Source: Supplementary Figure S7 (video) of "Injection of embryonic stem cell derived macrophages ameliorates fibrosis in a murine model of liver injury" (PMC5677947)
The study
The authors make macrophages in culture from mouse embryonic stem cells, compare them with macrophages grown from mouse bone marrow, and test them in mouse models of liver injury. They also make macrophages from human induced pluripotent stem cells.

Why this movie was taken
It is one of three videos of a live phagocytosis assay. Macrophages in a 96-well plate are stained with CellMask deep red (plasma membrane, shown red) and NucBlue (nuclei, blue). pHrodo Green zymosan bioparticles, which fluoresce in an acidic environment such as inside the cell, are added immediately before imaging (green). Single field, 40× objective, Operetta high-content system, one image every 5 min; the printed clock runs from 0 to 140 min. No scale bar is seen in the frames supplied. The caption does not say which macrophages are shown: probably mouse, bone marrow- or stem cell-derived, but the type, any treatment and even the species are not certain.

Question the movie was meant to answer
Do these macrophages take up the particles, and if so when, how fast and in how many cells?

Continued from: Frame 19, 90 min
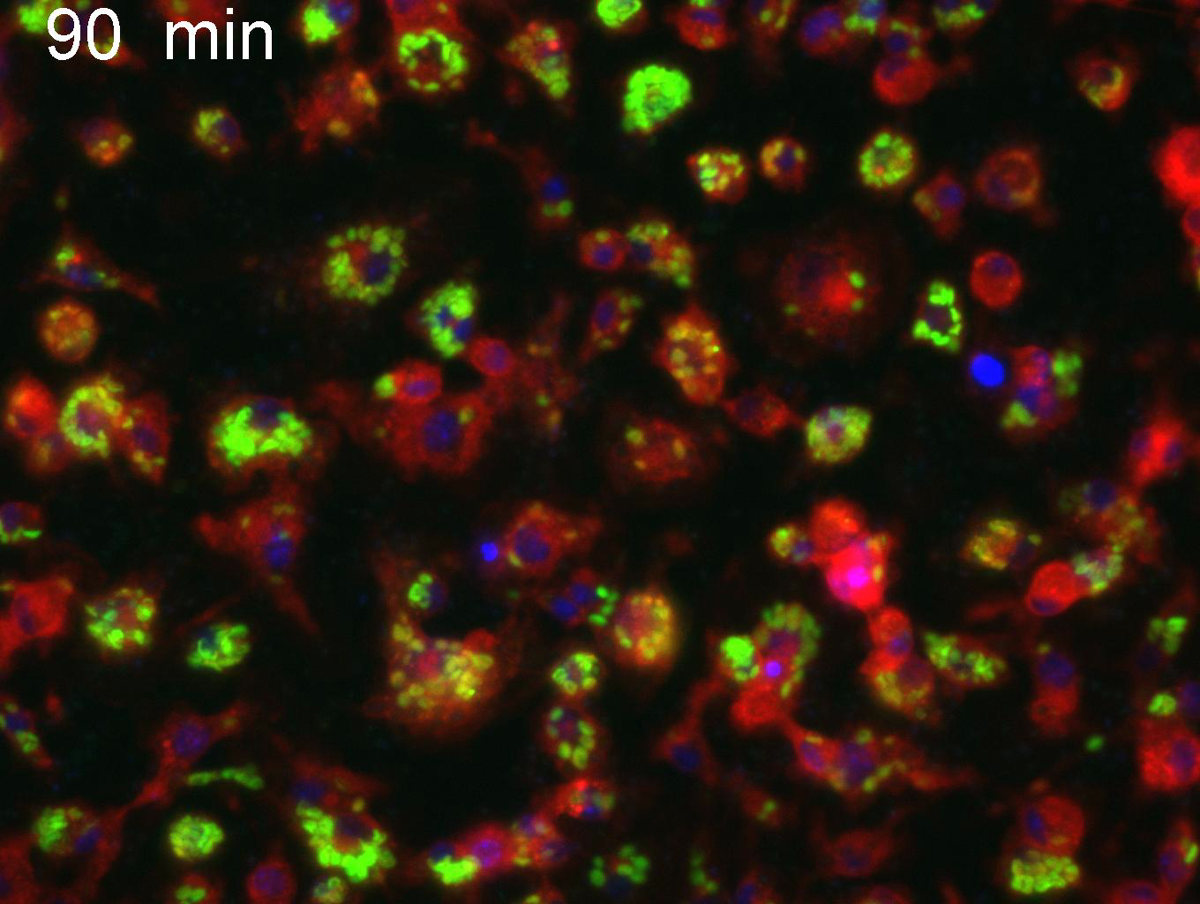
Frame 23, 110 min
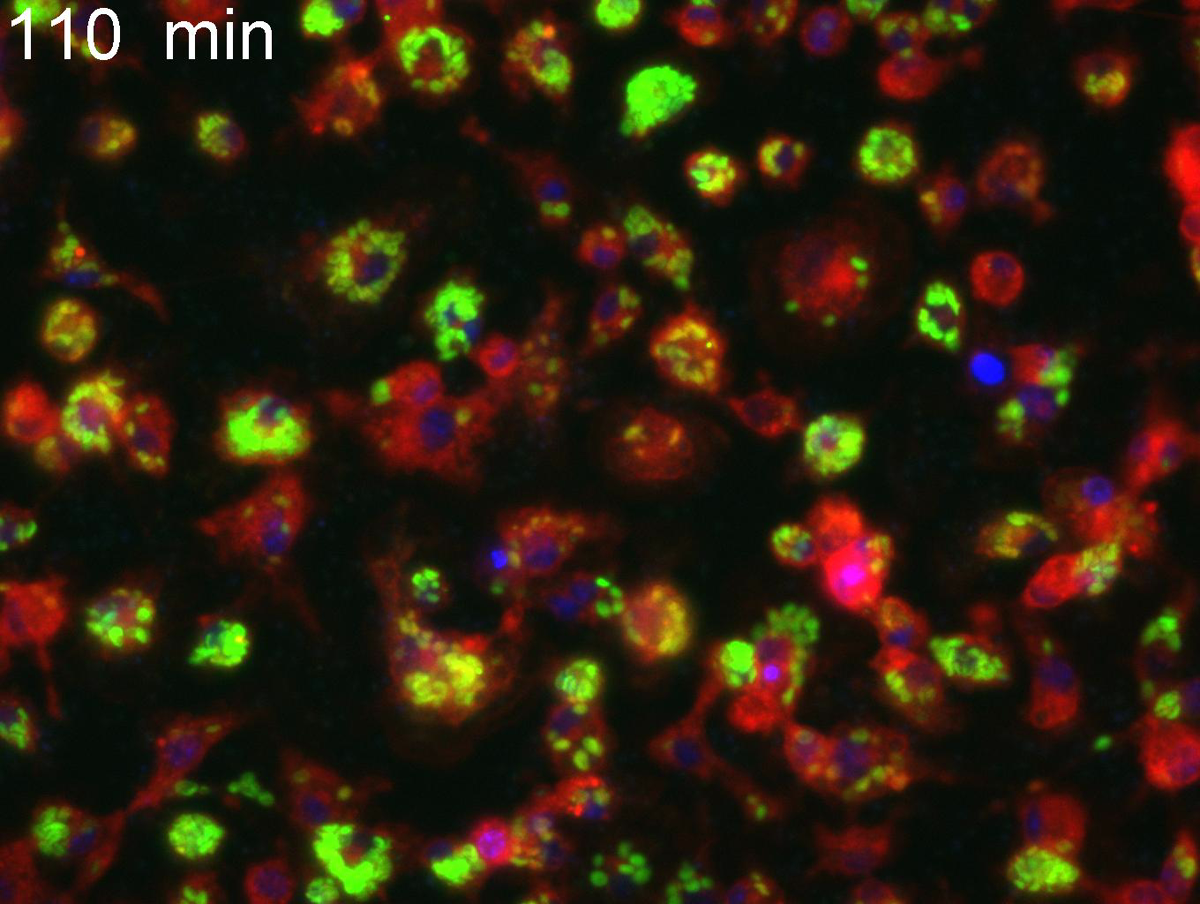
Macrophages that survive keep gaining acidified cargo between 90 and 110 minutes: total pHrodo signal rises by about a quarter, almost entirely in cells that are already loaded. Two heavy eaters draw crescents of phagosomes into tighter masses around the nucleus as their outlines shorten, probably through cortical contraction, which pHrodo cannot separate from continued acidification.

The loaded macrophage that lost its pHrodo signal now looks dead or dying. Its phagosomes stay dim, its nucleus becomes small, round and intensely NucBlue-stained from about 95 minutes, CellMask floods its body, and a pale dome and small bright blebs form at its edge. The swelling and unfragmented nucleus suggest lytic death; in mouse macrophages undergoing pyroptosis, membrane permeability coincides with swelling and arrested movement (PMC5682879), but nothing here identifies the pathway. A second cell, beside a loaded one, also gains strong, compact NucBlue and CellMask signal from about 100 minutes.

Cell shape stays dynamic. The big spread eater concentrates its phagosomes at one end, and a nearly cargo-free CellMask strand forms between it and a neighbour from about 95 minutes. A slender streak of puncta separates into two groups, its host membrane too faint to interpret. The broad, dense-centred cell now shows about four clear puncta, and several rounded cells remain negative.

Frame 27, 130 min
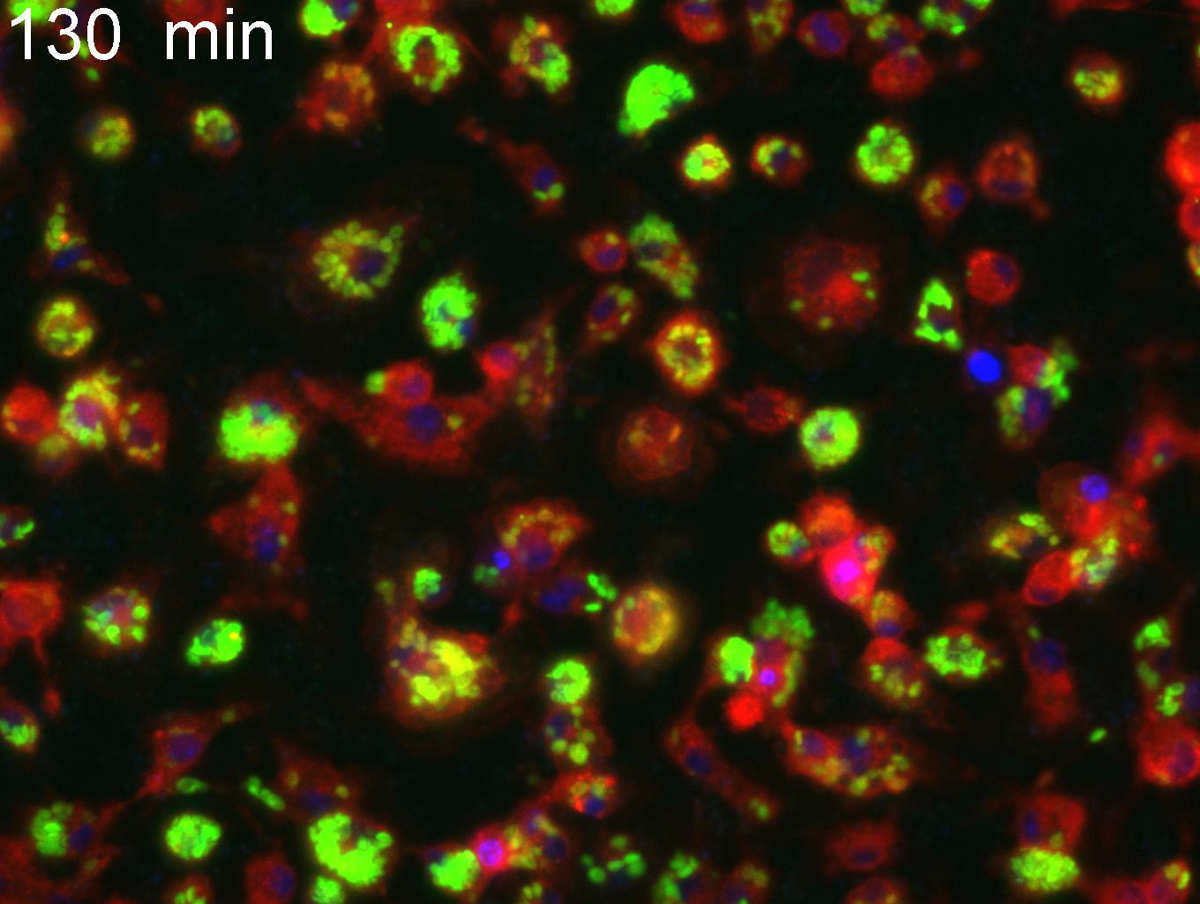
The macrophages have slowed but not stopped: from 110 to 130 minutes total acidified cargo still rises by nearly a fifth, and most loaded cells brighten, including those whose pHrodo is not saturated. Continued acidification or late capture could each supply the gain. A moderately loaded cell beside a compact, intense nucleus develops a clearer arc of puncta around its own nucleus, consistent with late phagosomes still acidifying or being drawn inward. A pHrodo speck close to that compact nucleus, first visible at about 90 minutes, grows into a small cluster, but no clear host membrane shows who holds it.

The dying phagocyte does not recover. Its phagosomes remain dim while its nucleus stains ever more intensely and CellMask stays strong, as expected if dyes enter a permeable, condensing cell.

The CellMask strand between the big spread eater and the arc-bearing neighbour persists, with a bright bead along it and no cargo inside. An elongated, lightly loaded macrophage fills out into a long, broad band with puncta at one end, showing that the population is not simply contracting.

Below a heavily loaded cluster, a nearly pHrodo-negative cell or cell portion condenses into a small sphere with strong CellMask by 125 minutes, perhaps from detachment or blebbing. Several rounded cells stay negative.

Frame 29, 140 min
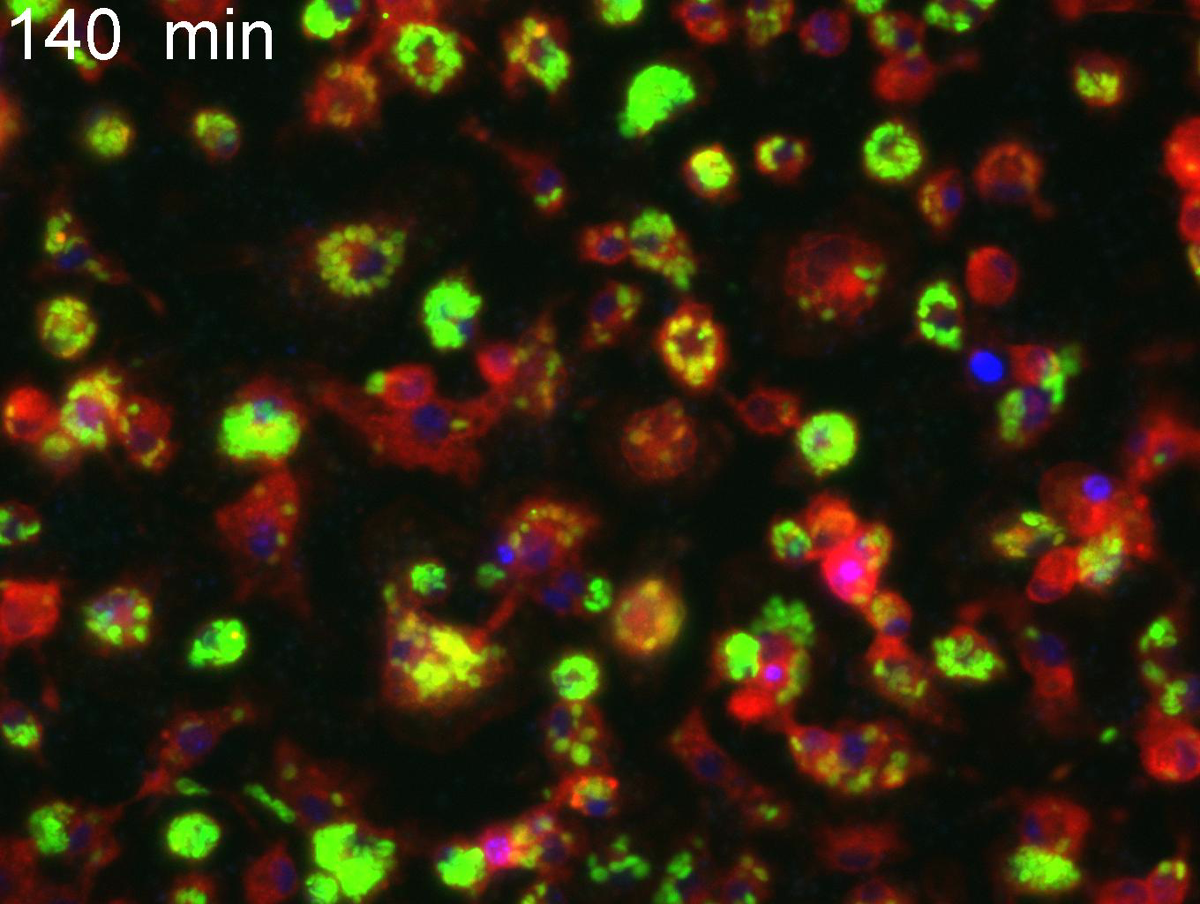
The macrophages are still gaining acidified cargo at the end: total pHrodo signal rises about 6% in the last 10 minutes, roughly two-thirds of the mid-movie rate, and saturation in the fullest cells would make this an underestimate. Uptake and acidification have slowed without reaching a plateau.

They also keep rearranging that cargo. Beside the paired nuclei, a loose chain of phagosomes gathers into a tight cluster, and elsewhere a phagosome ring closes and lengthens with its cell. Inward transport or cell contraction could do either. The CellMask strand between the big, heavily loaded eater and the neighbour with the phagosome arc becomes straighter and thicker; which cell made it is unclear, and no cargo crosses. The small sphere below the loaded cluster flattens and lengthens against its neighbours, so its rounding was reversible, which weakens my detachment or blebbing reading.

Overall, most macrophages take up zymosan: detectable acidification begins at 15 to 20 minutes, is widespread by 30, and continues to build to the end. Loads remain very uneven and some rounded cells stay negative. At least one loaded macrophage has lost its acid signal and probably died. Of the intense nuclei present at the start, one small body vanished early; others persist, one within a macrophage's outline.

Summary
These macrophages bind zymosan, enclose it in phagosomes and acidify it. pHrodo therefore reports acidified cargo, not the moment of capture; receptor recognition, actin-driven engulfment and V-ATPase pumping are known from other work. No cargo is detectable from 0 to 10 minutes, while some weakly attached cells are lost. Faint puncta appear at 15 to 20 minutes, and most cells are positive by about 30. Total signal then climbs almost steadily to about 70 minutes as puncta brighten and multiply, probably combining further capture with continuing acidification. After that, gains come mainly in cells already loaded, many gathering phagosomes into rings or crescents around the nucleus. The rise slows by about a third by the end but never stops: the signal grows by about a quarter from 110 to 140 minutes, and saturation hides part of it. Many heavy eaters become compact, probably through actomyosin contraction, yet others still extend processes. Loads stay very uneven. One heavily loaded macrophage loses its pHrodo signal after 80 minutes and then shows a condensed nucleus and swollen membrane, probably dying.

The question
Yes, these macrophages take up zymosan, but the movie answers only partly. The 0 and 20 minute frames bracket the onset of detectable acidification, the 30 and 50 minute frames show uptake across most cells, and 110 versus 140 minutes shows that loading continues. Half the final signal is reached at about 75 minutes. Scored by pHrodo near each nucleus, about 45% of cells are positive at 20 minutes, 70% at 30, 85% at 50 and over 90% from 90; a stricter threshold gives about 43% at 30 minutes and 75% at 50. These are estimates, because signal from neighbours leaks in and nuclei are hidden under bright cargo. Puncta encircling nuclei and moving with cells support internalisation. Engulfment itself begins at an unknown earlier time, and rate mixes settling, capture and acidification. One field, without an uptake-blocked control or known cell source, cannot compare macrophage types.

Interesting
First, a heavily loaded macrophage loses about two-thirds of its pHrodo signal between 80 and 100 minutes while an adjoining loaded cell keeps brightening. Its CellMask then floods the cell and its nucleus becomes round and intensely stained. I am confident of the sequence, less so of the cause. Phagosomes may leak or stop pumping before or as the cell dies; with growing Candida, damage to the phagosome membrane neutralises it (PMC6199499). So a low pHrodo load need not mean low uptake. A pH-independent particle label, a membrane-permeability dye and gasdermin or cathepsin inhibition would test this.

Second, many loaded cells compact, but some extend again. Phagocytosis may shift the balance between contraction and adhesion. I am fairly sure of the shape changes, not the cause, since unloaded cells also round. Tracking load against area, with particle-free and myosin-inhibited controls, would help.

Third, the intense nuclei have different fates. One small body on a rounded macrophage disappears between 15 and 25 minutes, and that macrophage stays almost free of pHrodo to 140. Another sits within a macrophage's outline throughout, and a large one persists with almost no CellMask around it. If these are dead cells, clearing them may compete with zymosan uptake, but one case is weak evidence and the body may simply have detached. Annexin V labelling and pHrodo-labelled apoptotic targets given with or without zymosan would test this.

